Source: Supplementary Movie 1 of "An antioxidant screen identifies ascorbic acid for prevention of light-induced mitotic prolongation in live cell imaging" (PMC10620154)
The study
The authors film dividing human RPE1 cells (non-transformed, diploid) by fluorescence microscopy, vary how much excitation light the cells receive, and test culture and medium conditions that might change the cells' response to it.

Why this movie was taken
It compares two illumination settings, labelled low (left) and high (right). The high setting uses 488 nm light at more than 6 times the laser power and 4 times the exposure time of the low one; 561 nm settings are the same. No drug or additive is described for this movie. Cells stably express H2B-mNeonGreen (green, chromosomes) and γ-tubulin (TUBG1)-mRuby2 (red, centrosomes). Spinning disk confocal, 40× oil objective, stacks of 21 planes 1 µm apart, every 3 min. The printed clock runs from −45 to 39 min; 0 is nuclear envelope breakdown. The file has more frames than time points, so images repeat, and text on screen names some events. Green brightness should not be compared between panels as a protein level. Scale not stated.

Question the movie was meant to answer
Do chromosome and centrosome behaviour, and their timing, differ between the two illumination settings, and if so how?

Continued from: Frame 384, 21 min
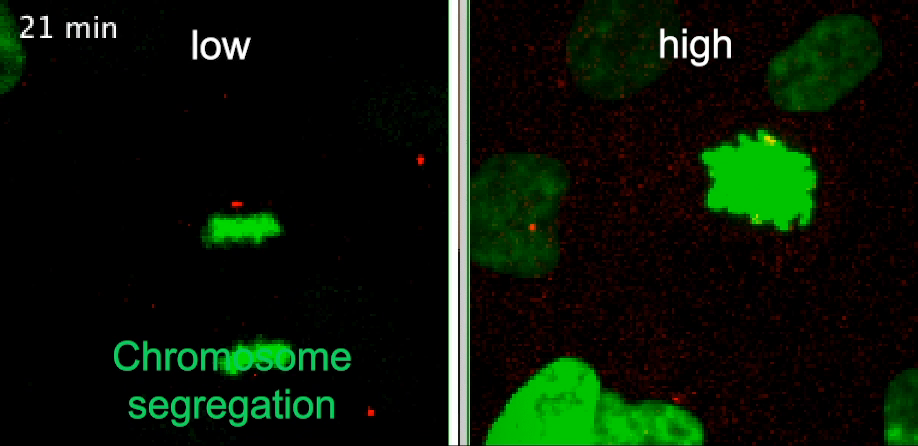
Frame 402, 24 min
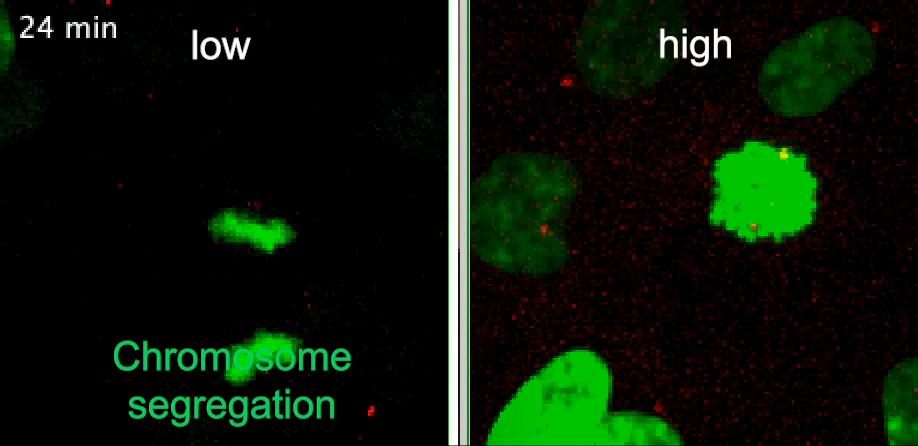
The low-light cell seems to have finished moving its chromosomes apart and may be passing from anaphase B toward telophase. Its two H2B masses stop separating and instead tilt, so that they lie closer together on one side than the other. Spindle elongation has probably ended, with uneven furrowing or daughter-cell shape change turning the chromatin, although neither membrane nor furrow is labelled. The γ-tubulin spot at the visible pole is now barely detectable; mitotic centrosomes do shed γ-tubulin at exit, but one faint time point cannot show that.

The high-light cell still has not segregated. Its chromosomes round up into a more compact mass with shorter protruding arms, while its poles keep about the same spacing and their axis turns slightly. Chromatin now reaches just beyond both γ-tubulin foci. The projected pole spacing is about 85% of that in the low-light cell at metaphase, so, if the two spindles are equally long, a tilt of only about 30° would account for it. A disc-shaped plate tilted that much would also spread across most of the spindle in projection. An aligned plate on a tilted spindle is therefore as plausible as incomplete congression with an active checkpoint, and saturation still hides the interior.

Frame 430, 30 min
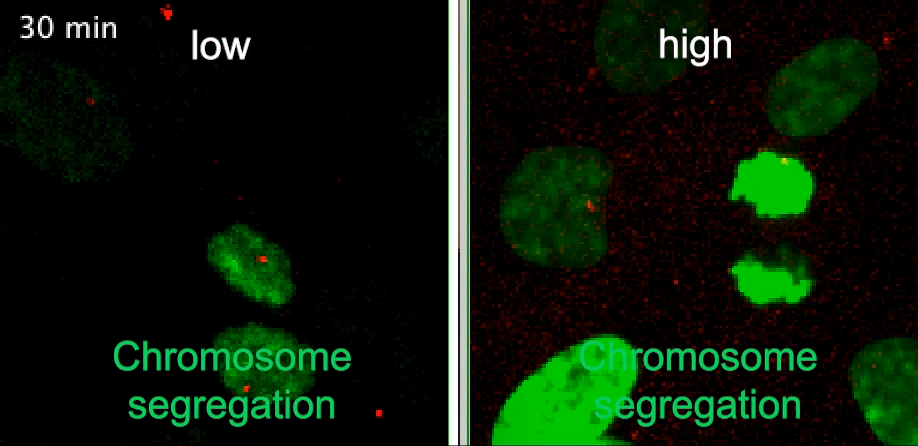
The high-light cell has now segregated its chromosomes. Its H2B mass is split by a jagged gap at 27 min, with arms still spanning it, and by 30 min, when the authors' label appears, two masses lie well apart with no obvious bridge; fainter chromatin facing the midzone may be lagging arms. The checkpoint was therefore presumably satisfied by about 24 min. Each separating set is broad along the division axis, unlike the thin bars of the low-light cell, so this spindle is probably tilted, and an aligned plate may have been hidden before the split. The split is first seen 9 minutes later than in the low-light cell and labelled 12 minutes later. The sets have only begun to part at 27 min, whereas the low-light sets were already far apart when first seen at 18 min, so the true delay is probably nearer the longer value, still with one cell per setting.

The low-light cell is in telophase or just beyond. Its daughter chromatin broadens into dimmer, rounder nuclei, consistent with decondensation as CDK1 activity falls and envelopes reform. The nuclei move about 15% closer, probably as the daughters reshape and respread. Each carries a γ-tubulin focus by 30 min, so the faint spot at 24 min did not mean lasting loss.

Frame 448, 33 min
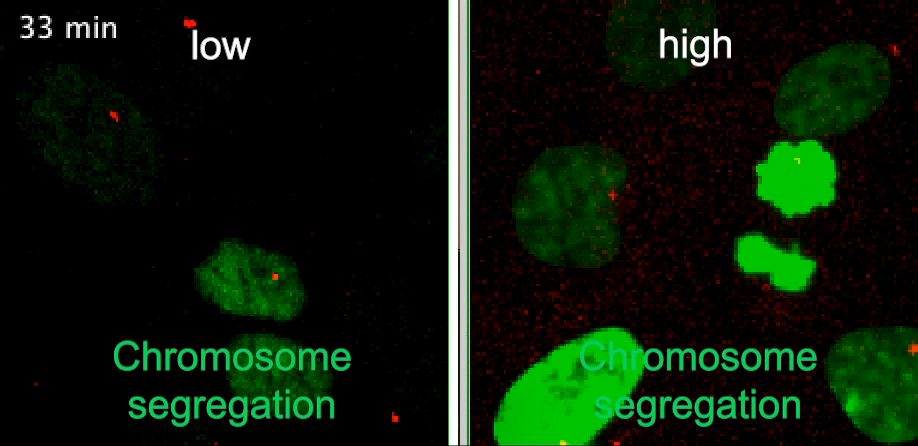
The high-light cell is finishing anaphase and may be entering telophase, with its daughter chromosomes drawing into compact masses. Most of the fainter H2B facing the midzone at 30 min has been gathered in, but a small faint stub remains on one mass, pointing toward its sister without reaching it, so probably a late arm rather than a bridge. One mass now looks like a scalloped disc with its γ-tubulin focus farther inside the outline, as if seen more nearly from the pole; the other is a narrow, two-lobed bar. The two sets have therefore probably tilted differently, and their projected distance falls by about a tenth. Cytokinetic shape change or spindle rotation could do this. A faint γ-tubulin spot lies just outside the barlike mass, on the side away from its sister, so its pole probably persists.

The low-light daughters keep rebuilding interphase-like nuclei. The unobscured nucleus broadens and its H2B becomes more even, strengthening the case for decondensation. It keeps its γ-tubulin focus; the label may hide its sister's.

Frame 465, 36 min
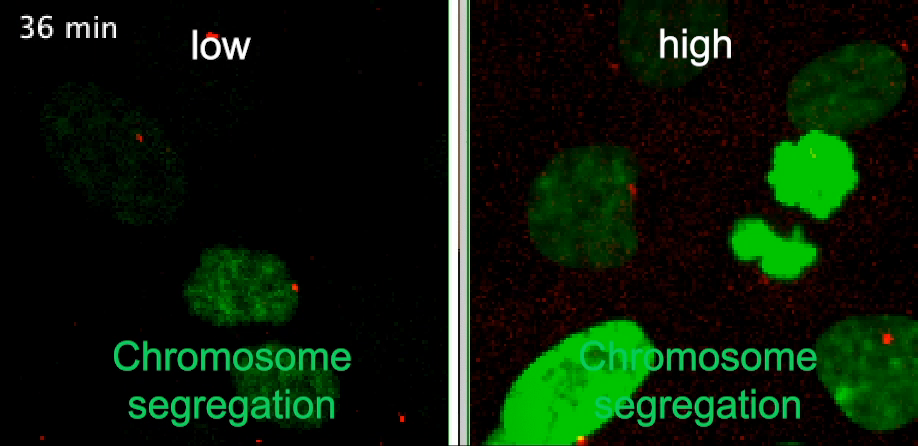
The high-light cell is probably passing into telophase, but one daughter set still has a chromosome arm or small chromatin lobe to gather in. The stub of H2B on the barlike mass that points toward its sister is clearer than at 33 min, perhaps because the mass has turned. The stub does not visibly join the other mass, so it is not evidence of a bridge. The axis between the two sets turns while their spacing barely changes, consistent with cytokinetic reshaping rather than further spindle elongation. The other set broadens by about a fifth in area, which could be early decondensation or tilt. The faint γ-tubulin signal on the barlike mass's outer side is still there, supporting a persisting pole.

The low-light cell's unobscured daughter nucleus stays interphase-like. Its centrosome shifts from over the chromatin to the nuclear rim, as microtubule forces or a slight nuclear turn could produce after mitosis.

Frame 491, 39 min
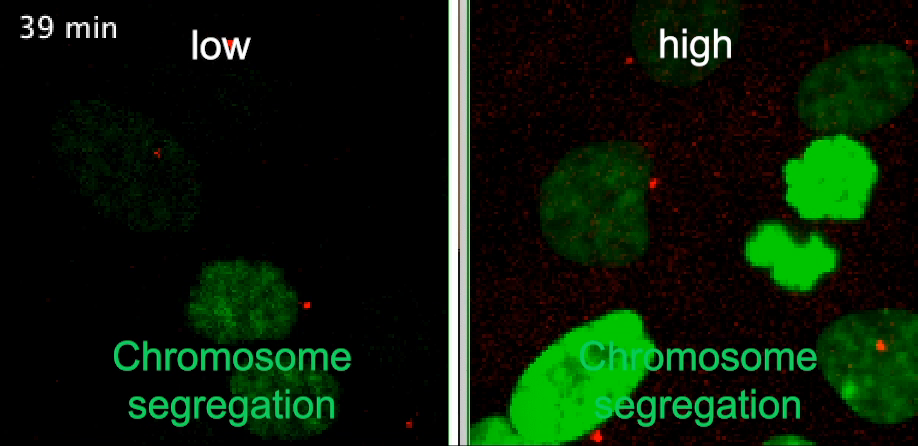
The high-light cell is probably drawing its last late chromatin into the daughter set. The H2B stub that faced the sister at 36 min is now a short, broad lobe on a thicker mass, with no visible bridge. The other set becomes smoother-edged with a few dim gaps, as expected early in telophase, although saturation and tilt could contribute. Neither pole's γ-tubulin is clear now, which cannot show loss at these bright masses.

The low-light daughter nucleus rounds further, and its centrosome now lies just outside the nuclear rim. Microtubule forces probably move it as the daughter respreads. The movement of the whole field is mostly drift.

Both cells complete segregation with two centrosomes, but in the high-light cell centrosome separation is labelled 12 minutes later relative to envelope breakdown, and segregation is first visible 9 minutes later and labelled 12 minutes later. Light-induced stress could slow both steps, yet one cell per setting cannot separate that from normal variation.

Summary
A dividing RPE1 cell must separate its duplicated centrosomes, condense its chromosomes, build a bipolar spindle after envelope breakdown and part its sister chromatids. Eg5, dynein, CDK1 and the spindle checkpoint normally drive or time these steps; none is labelled here.

In the low-light cell, the γ-tubulin foci moved back and forth, then separated decisively from −30 min. H2B showed probable condensation from −12 min. The centrosomes nearly overlapped in projection at −6 min, then reappeared on opposite sides of the chromosomes by 0 min. Chromosomes formed a plate by 12 min and were widely separated by 18 min, and daughter nuclei re-formed by about 30 min.

In the high-light cell, the centrosomes stayed paired until about −24 min, separated clearly by −18 min and reached opposite sides of the nucleus by −12 min. They then shifted toward one side of it, so that at breakdown they were close together in projection. Their spacing widened afterwards while chromosomes remained one broad mass. The chromatids had begun to part by 27 min, and the chromosome sets were compact at 39 min. Both cells segregated their chromosomes into two sets.

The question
The movie answers this partly. The sequence of events is shared, but timing relative to envelope breakdown differs. Labelled centrosome separation begins at −30 min in low light and −18 min in high light; at −24 min the low-light centrosomes are far apart while the high-light pair barely shows a gap. Chromatids are first seen apart at 18 min versus 27 min, and the authors' segregation labels appear at 18 and 30 min. So the high-light cell separates centrosomes closer to breakdown and takes about 9 to 12 minutes longer to segregate. Congression may also be slower, but saturation and a probably tilted spindle leave that uncertain. One cell per setting cannot show that light is the cause. Another pair, in Supplementary Movie 3, is labelled −30 and 18 min in low light and −18 and 24 min in high light: the same direction, though these are also chosen examples.

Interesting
First, labelled separation to labelled segregation takes 48 minutes in both cells. Envelope breakdown falls later in that interval in low light, so the high-light cell may have entered prometaphase with a less prepared spindle. Its centrosomes at breakdown are about 80° apart around the chromosomes in projection, against nearly 180° in low light, and in other work centrosome position at breakdown affects mitotic timing and fidelity [PMC10791920]. Confidence is low, because depth is not shown. Many tracked cells could show whether pole position at breakdown predicts mitotic duration; partial Eg5 inhibition in low light would test cause.

Second, the low-light centrosomes converge in projection by −6 min and are wide apart by 0 min. They may stack on opposite nuclear faces, the shortest axis of a flat nucleus, which could aid capture. They may instead truly approach each other beneath the nucleus, as centrosomes do when forces opposing Eg5 win [PMC7262599]. Confidence in stacking is moderate at best; three-dimensional distances from the existing stacks would decide.

Third, the dividing high-light cell has far stronger H2B-mNeonGreen signal than most neighbours under the same light. Reporter level could affect light sensitivity or mitosis itself. The brightness difference is clear, its effect speculative. Sorting cells by expression, then filming each group at both settings, would separate these.

